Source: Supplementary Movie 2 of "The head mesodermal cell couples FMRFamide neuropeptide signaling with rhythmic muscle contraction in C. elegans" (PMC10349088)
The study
The authors film calcium in freely moving adult C. elegans and use mutants to ask how cells of the neck region take part in the defecation motor program, a rhythmic behaviour with a period of about 50 s that includes a contraction of the anterior body wall (neck) muscles.

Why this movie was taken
It tests a mutant lacking frpr-17, which encodes a neuropeptide receptor (GPCR). It shows one day 1 adult during one cycle. Green is calcium sensor, brighter when calcium rises: GCaMP3 in the intestine, GCaMP6 in the motor neuron AVL and in the head mesodermal cell (hmc), an H-shaped cell with long dorsal and ventral processes in the neck. All are in the same green channel, so they differ only by position and shape. Single panel, 20x objective, no labels, clock or scale bar. The methods give 4 frames per second for recording; playback speed is not stated and many file frames are repeats. The worm crawls, so position and orientation change.

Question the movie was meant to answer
In a frpr-17 mutant, does calcium change in the intestine, AVL and hmc during a cycle, and if so where and when?

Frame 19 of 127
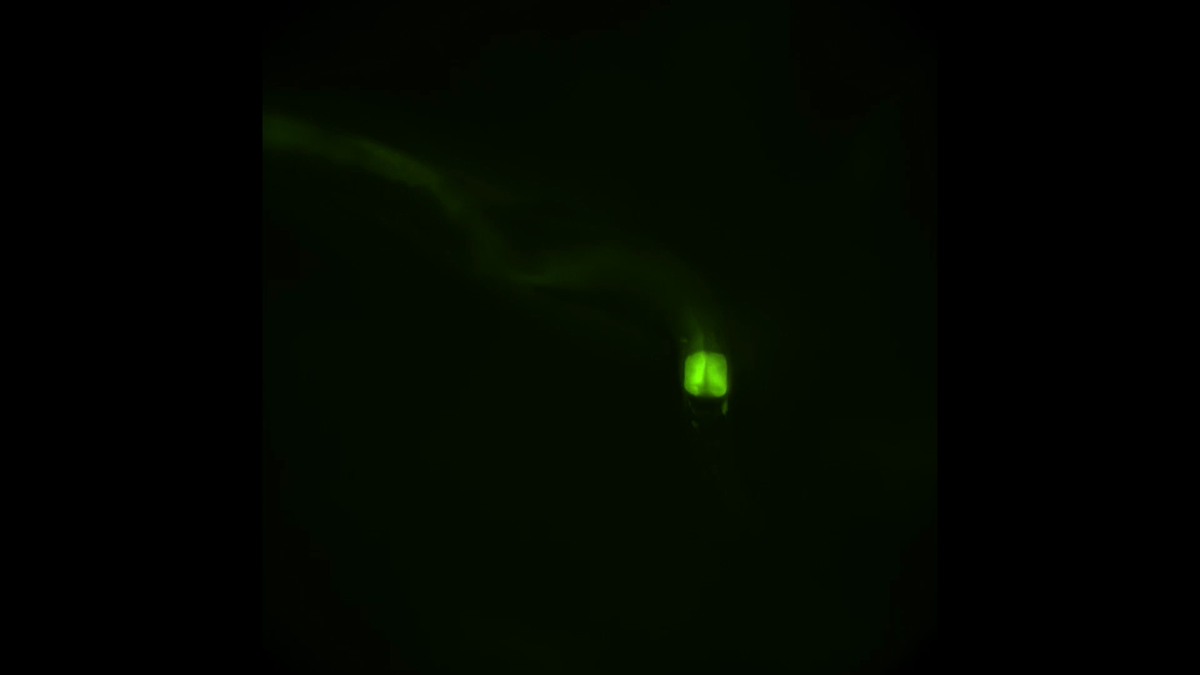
The defecation program couples a gut clock to muscles. In wild-type worms, a calcium wave about every 50 s starts in the posterior intestine and spreads forward. Intestinal cells release the peptide NLP-40, which activates the motor neurons AVL and DVB through the receptor AEX-2. The posterior body contracts first, then the neck muscles, then the enteric muscles expel gut contents. The hmc sits beside the pharynx and is joined to neck muscles by gap junctions, so it is well placed to drive the neck step. This animal lacks the peptide receptor FRPR-17; the test is whether the intestinal wave still occurs and whether AVL and hmc still respond to it.

The worm is probably between waves. The paired, block-shaped cells are most likely the first intestinal ring, abutting the dark pharynx, with the head beyond. They glow strongly while the intestine behind them stays dim, but one frame cannot separate raised calcium from higher sensor expression there, or exclude the tail end of an earlier wave. Neither hmc nor AVL is clearly active: no bright H-shaped outline fills the neck, and the few faint spots around the pharynx cannot be assigned with confidence. This is the baseline for later changes.

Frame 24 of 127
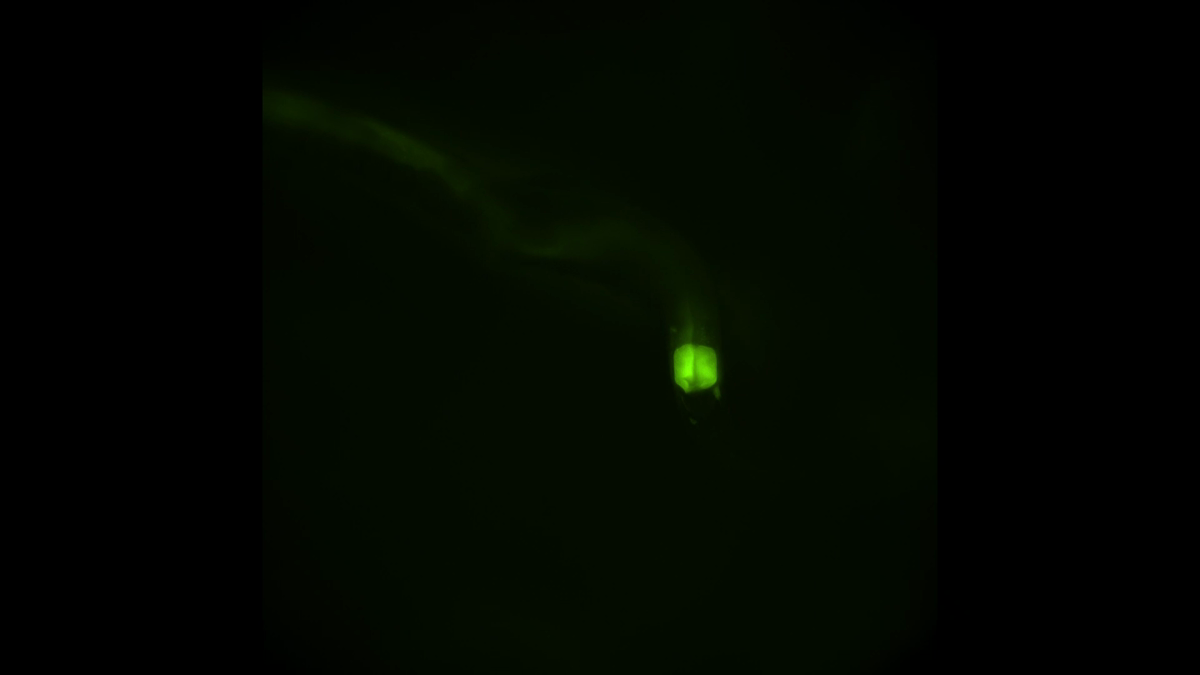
The defecation clock still appears to be between waves. The first intestinal ring stays about as bright as before and the intestine behind it remains dim, with no rise spreading forward. The ring's steady brightness favours high sensor expression or sustained calcium over the fading tail of an earlier wave, though this interval is short.

The neck shows no hmc or AVL response. The faint spots beside the pharynx move with the animal, so they probably belong to its own cells, but they do not brighten and no H-shaped outline appears. That is expected if the intestine has not yet signalled, so it says nothing about the loss of FRPR-17.

The body changes posture slightly, and by the end of the interval the front edge of the ring has become more pointed on one side. The ring is probably being deformed where it meets the pharynx as the neck bends or rolls; without a calcium rise or clear neck shortening, this is not evidence of the neck contraction.

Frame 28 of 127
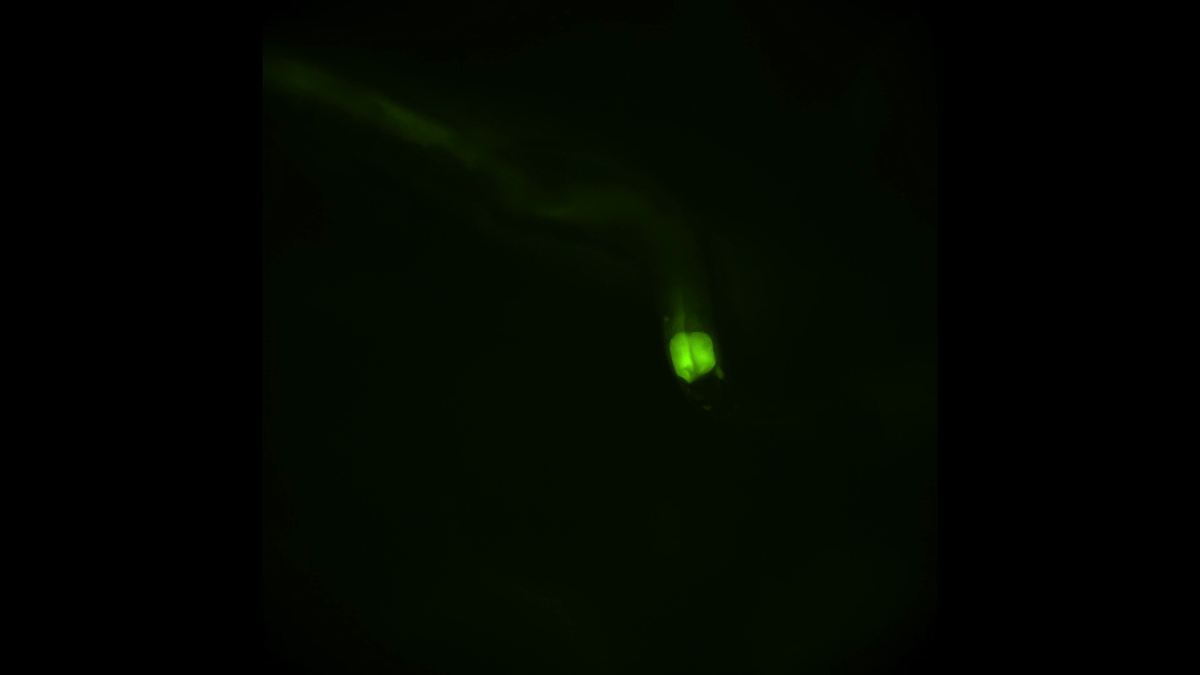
The calcium clock remains quiet in the visible intestine. The first ring keeps about the same brightness and the intestine behind it stays dim, with no rise travelling forward. A longer stretch of steady signal makes high sensor expression in the ring more likely than a fading earlier wave, though sustained calcium is still possible.

The neck swings to one side instead of contracting. The faint spot ahead of the ring shifts sideways but stays about as far from it, so the tissue between them is bending or rolling, not shortening. The two intestinal cells tilt with it, their rear cleft deepens and their front comes to a blunter-sided point, probably because they are soft and pressed against the pharynx. Body-wall muscles used for foraging and crawling can explain this.

The spots beside the pharynx do not brighten and no hmc outline appears. Without a visible intestinal wave, this silence still cannot be blamed on the loss of FRPR-17.

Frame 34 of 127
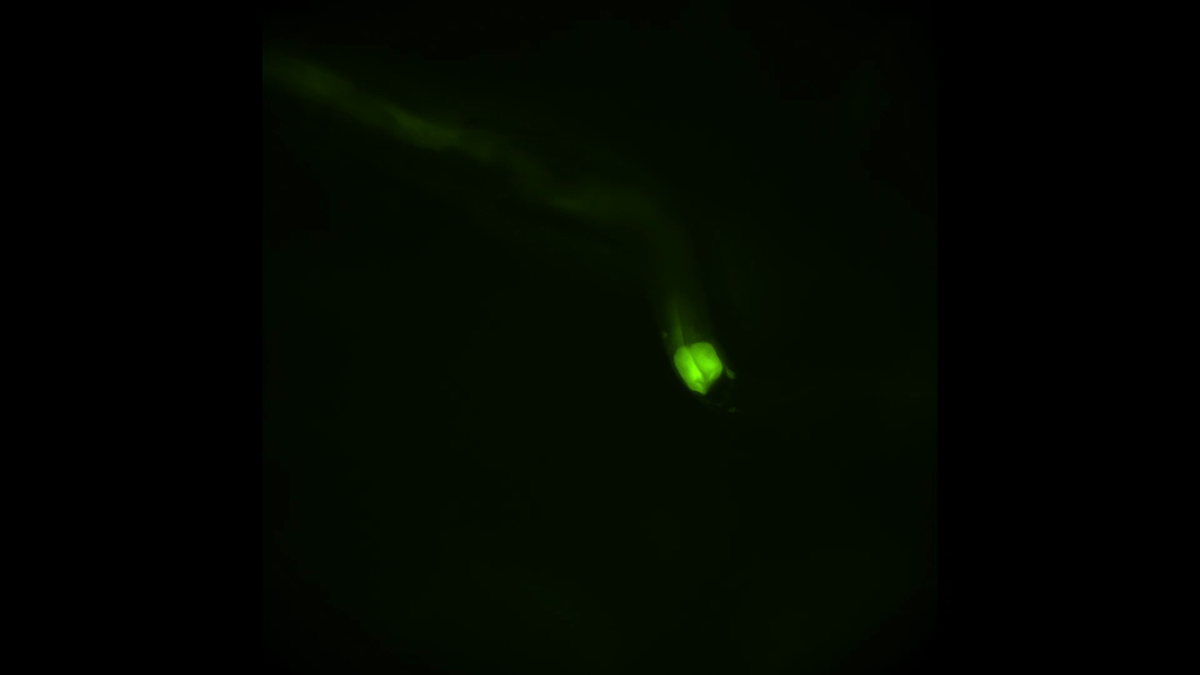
The intestine and neck stay between calcium events while the worm creeps forward, bending its front end to one side. The first intestinal ring keeps about the same brightness. The dim intestine behind it slides forward with the crawling body, so the small displacement of its brighter patch is tissue movement, not a spreading wave.

The neck is still steering, not contracting. The ring and the spots beside and ahead of it turn together, and their spacing hardly changes, whereas a neck contraction should draw them closer. The cleft between the paired cells becomes oblique, and a second crease shows at the ring's front, probably as bending or rolling presses these soft cells against the pharynx.

The elongated spot beside the ring's front is close to where the hmc body should lie, but its identity remains a guess. It does not brighten, no H-shaped processes appear, and AVL shows no identifiable response. With no intestinal trigger in view, FRPR-17's role remains untested.

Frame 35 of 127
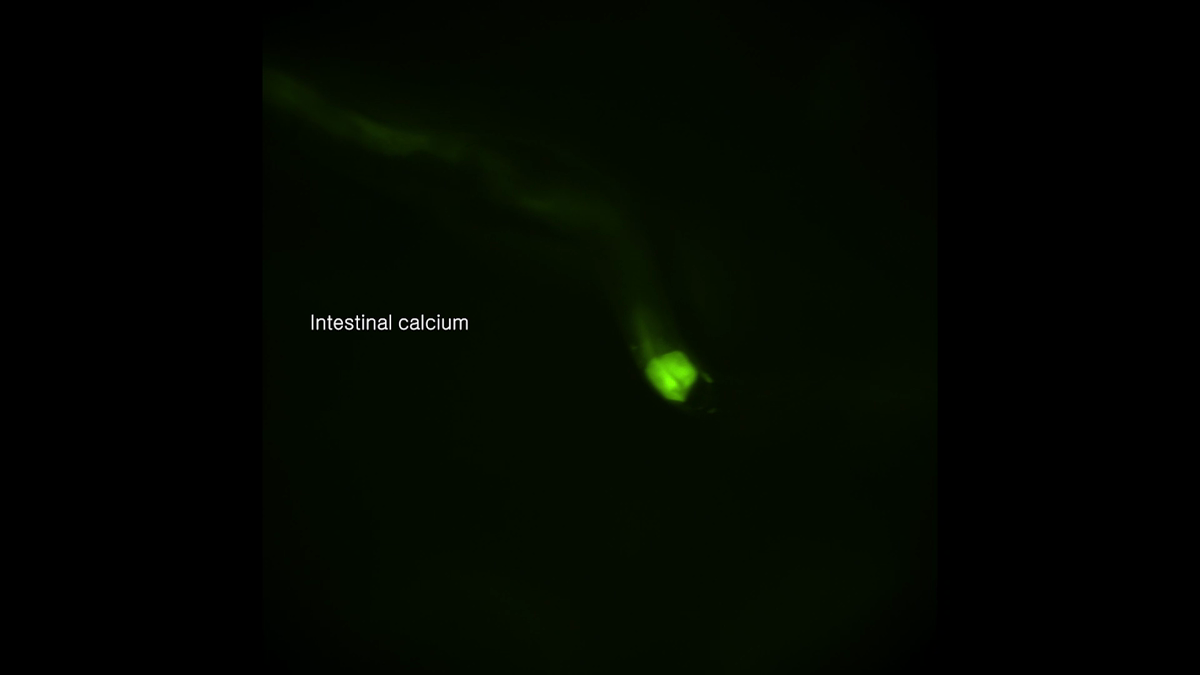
The intestinal clock may now be entering its calcium phase: the authors' label "Intestinal calcium" appears here. The visible change is slight. The first ring has a somewhat broader bright core, and the strip of intestine just behind it looks a little stronger. The cells also lose their sharp cleft as they roll or leave focus, which could cause part of this. No wave front crosses the dim intestine further back, and its posterior end, where waves start in wild type, is out of view.

The visible body shifts tailward, with the head lagging and turning, unless the stage moved. A brief reversal could do this, or a posterior body contraction pulling on the midbody. The neck does not shorten, since the ring and the spot ahead of it stay about equally far apart.

Neither hmc nor AVL visibly responds yet. If the intestinal signal has begun, the coming frames can test whether they respond without FRPR-17.

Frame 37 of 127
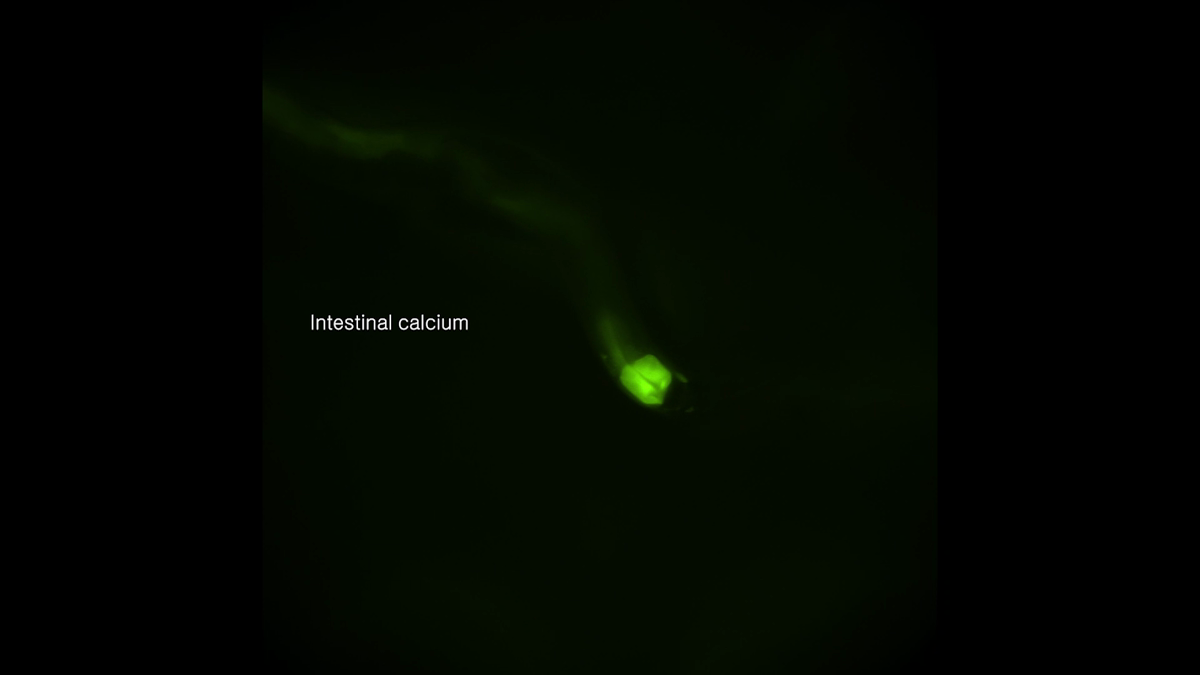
The anterior intestine is probably in an early or weak part of its calcium phase. The strip just behind the first ring looks slightly stronger and better defined, but the ring's sharp cleft has also returned, so part of that gain may be sharper focus. The cleft's return suggests its loss in the last note came from rolling or defocus, not a calcium change. The midbody intestine remains dim and no wave front crosses it.

The visible body keeps sliding tailward, its midbody and first ring moving by similar amounts with little change in spacing. Brief backward crawling, a pull from a posterior contraction out of view, or stage movement could each do this.

The neck does not shorten: the spots beside and ahead of the ring keep their distances from it. They do not brighten and no H-shaped hmc outline appears. AVL and hmc therefore show no clear response yet, but it is too early to call this a failure without FRPR-17, since both act downstream of the intestinal signal.

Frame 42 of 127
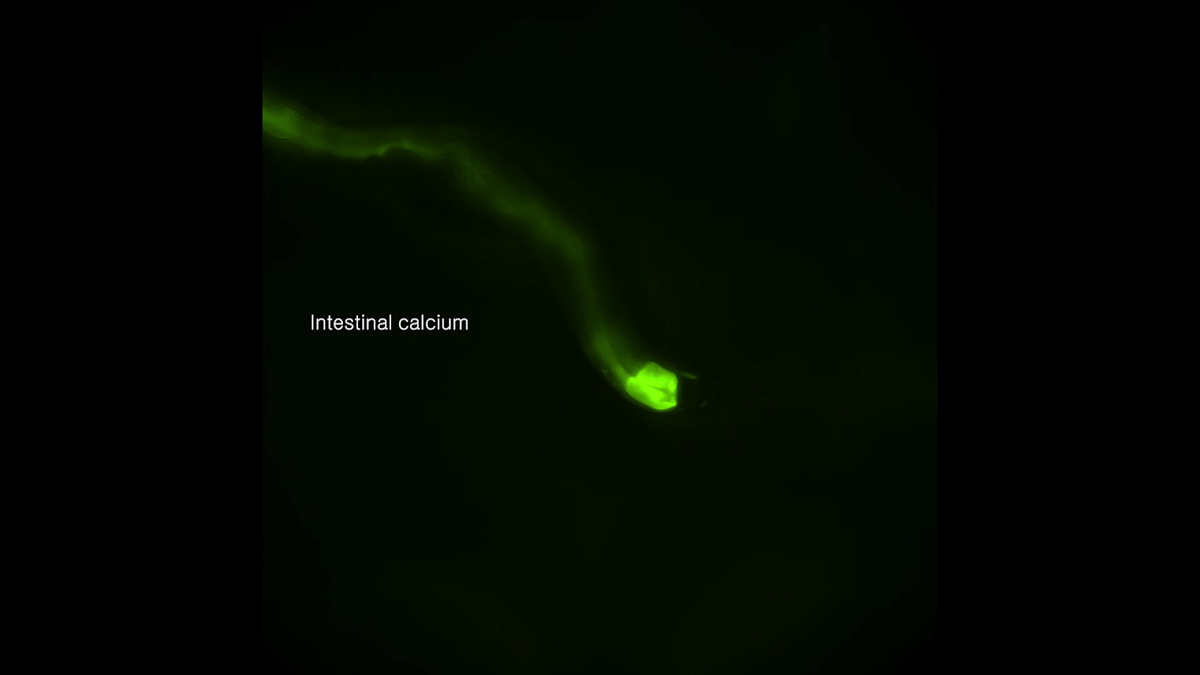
The intestine now mounts its calcium rise without FRPR-17: GCaMP brightens along the whole visible gut, from the rearmost visible part to the first ring. A faint gain shows first in the strip behind the ring, then nearly the whole gut jumps in one abrupt step. Refocusing may sharpen some edges, but it would hardly brighten such a long stretch together. The ring brightens too, so its steady glow was a starting level, with more calcium now added on top.

In wild type, IP3 receptors release calcium from the endoplasmic reticulum, and gap junctions help pass the wave forward between gut cells. The order seen here does not show that direction. After the jump the strip behind the ring is already close to its brightest, whereas much of the rearmost visible gut has made only about a fifth of its rise. The posterior end is out of view, the extreme rear edge also jumps, and glare from the ring may flatter the front, so a posterior start is neither shown nor excluded.

The spots beside and ahead of the ring turn with the head, without brightening or drawing closer to it. No hmc outline, AVL response or neck shortening appears yet. With the trigger now visible, any continued silence downstream becomes informative.

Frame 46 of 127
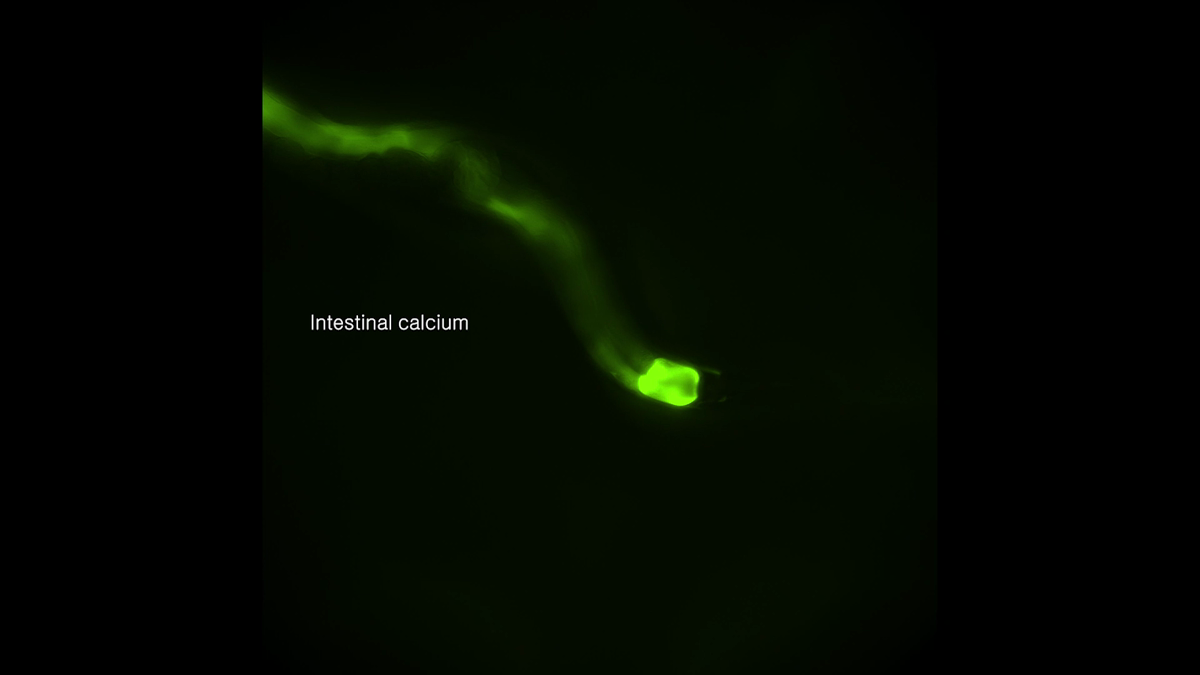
The intestinal calcium rise continues to build without FRPR-17. The strip behind the first ring had almost reached its peak and gains little more, the midbody climbs to its maximum, and the rearmost visible gut catches up last, rising most steeply. The visible order is therefore front to rear or nearly simultaneous, not a clean forward front, though glare from the ring and different sensor levels blur it. The first ring becomes so bright that its cleft largely disappears, partly because the signal is near saturation, leaving a dimmer hollow at its front.

The first ring moves headward while the midbody barely advances, and the neck and front of the gut stretch: the ring looks longer along the body but no wider, and the spots on both sides lie farther from the spot behind the ring. A posterior contraction out of view may be pushing gut contents forward, or the front of the body may be extending as it straightens; neither can be confirmed.

The elongated spot beside the ring looks slightly longer, but without H-shaped processes or a clear brightening this is not an hmc response. AVL also shows none, and the neck does not shorten. Because both act downstream of the wave, a delayed response remains possible.

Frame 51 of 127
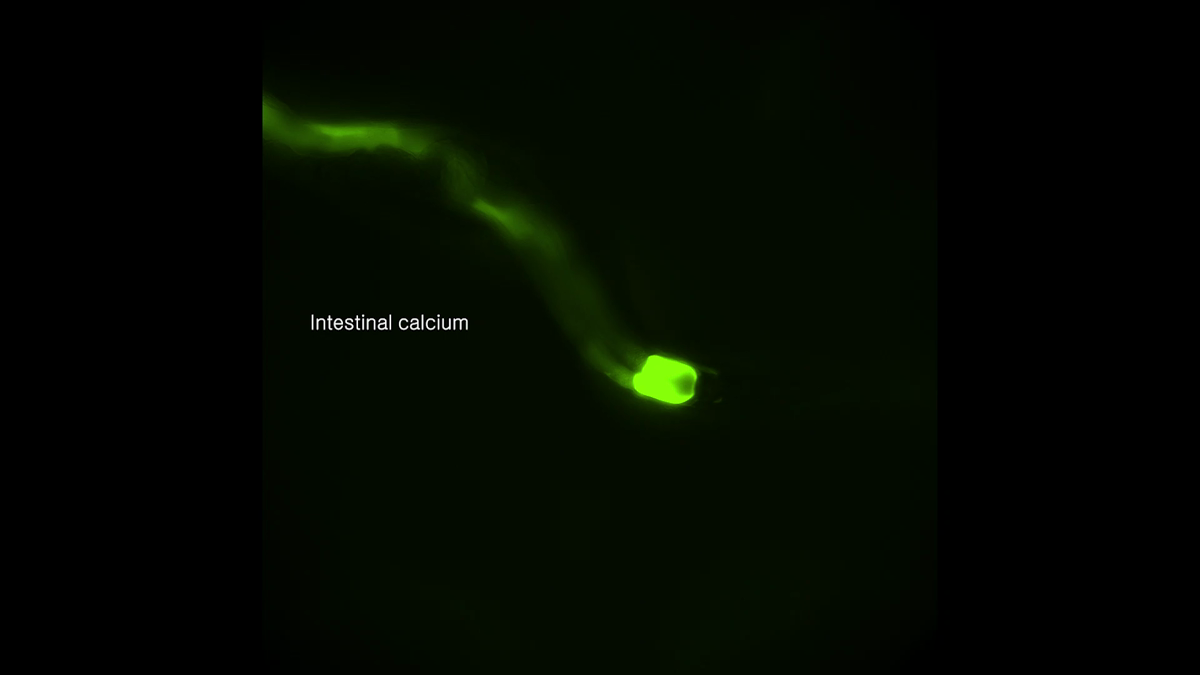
The calcium rise now fills the front of the gut: GCaMP in the first ring climbs in a late step until most of the ring saturates. Elsewhere the gut is already at or past its peak. The strip just behind the ring and the midbody have begun to dim, while the rearmost visible gut reaches its maximum and holds. This order is not a forward-moving wave, in which the rear should lead and fade first. Saturation hides when the ring itself peaks, and sensor levels differ between segments, so the direction of the wave cannot be read from this view. The remaining dim pocket at the ring's front is probably where the pharyngeal-intestinal valve inserts, or part of the lumen.

The midbody slides tailward more than the ring does, so the anterior body lengthens slightly between them. A posterior contraction out of view could pull it this way, as could crawling or a straightening bend.

The spots beside and ahead of the ring keep their spacing and do not brighten; the elongated one even fades a little. So hmc and AVL show no identifiable response and the neck does not shorten, although their response could still follow the intestinal peak.

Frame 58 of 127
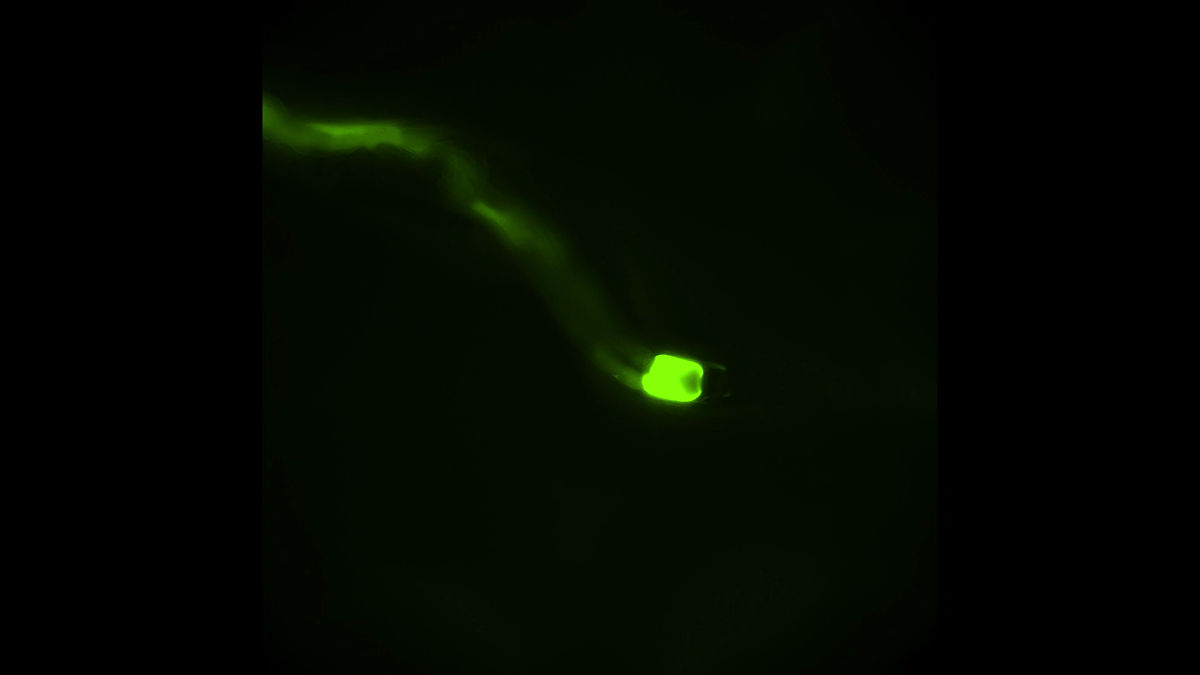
The intestine is leaving its calcium peak, and the part nearest the first ring fades first. The strip behind the ring loses about half its rise, the midbody dims less, and the rearmost visible gut changes little. This is the opposite of the back-to-front recovery expected after a forward wave, so segments may simply differ in how long they hold calcium. The ring stays saturated, so a small fall there would be hidden. In gut cells generally, pumps return calcium to stores or expel it, and cytosolic calcium falls gradually.

The ring and the spots ahead of it move headward while the midbody stays nearly still, so the anterior body extends or straightens. The spots keep about the same distance from the ring, with no neck contraction.

The elongated spot beside the ring's front looks a little sharper, and a faint curved thread shows near the opposite corner. These could be hmc or neuronal processes, but refocusing or the ring's glow could explain them. No H-shaped hmc flash or clear AVL response follows the peak yet. In wild-type worms AVL spikes about 3 s after the intestinal wave (PMC9120479); if each fresh image is one quarter-second recording, only about 2 s have passed since the clear rise, so this silence is not yet a failure.

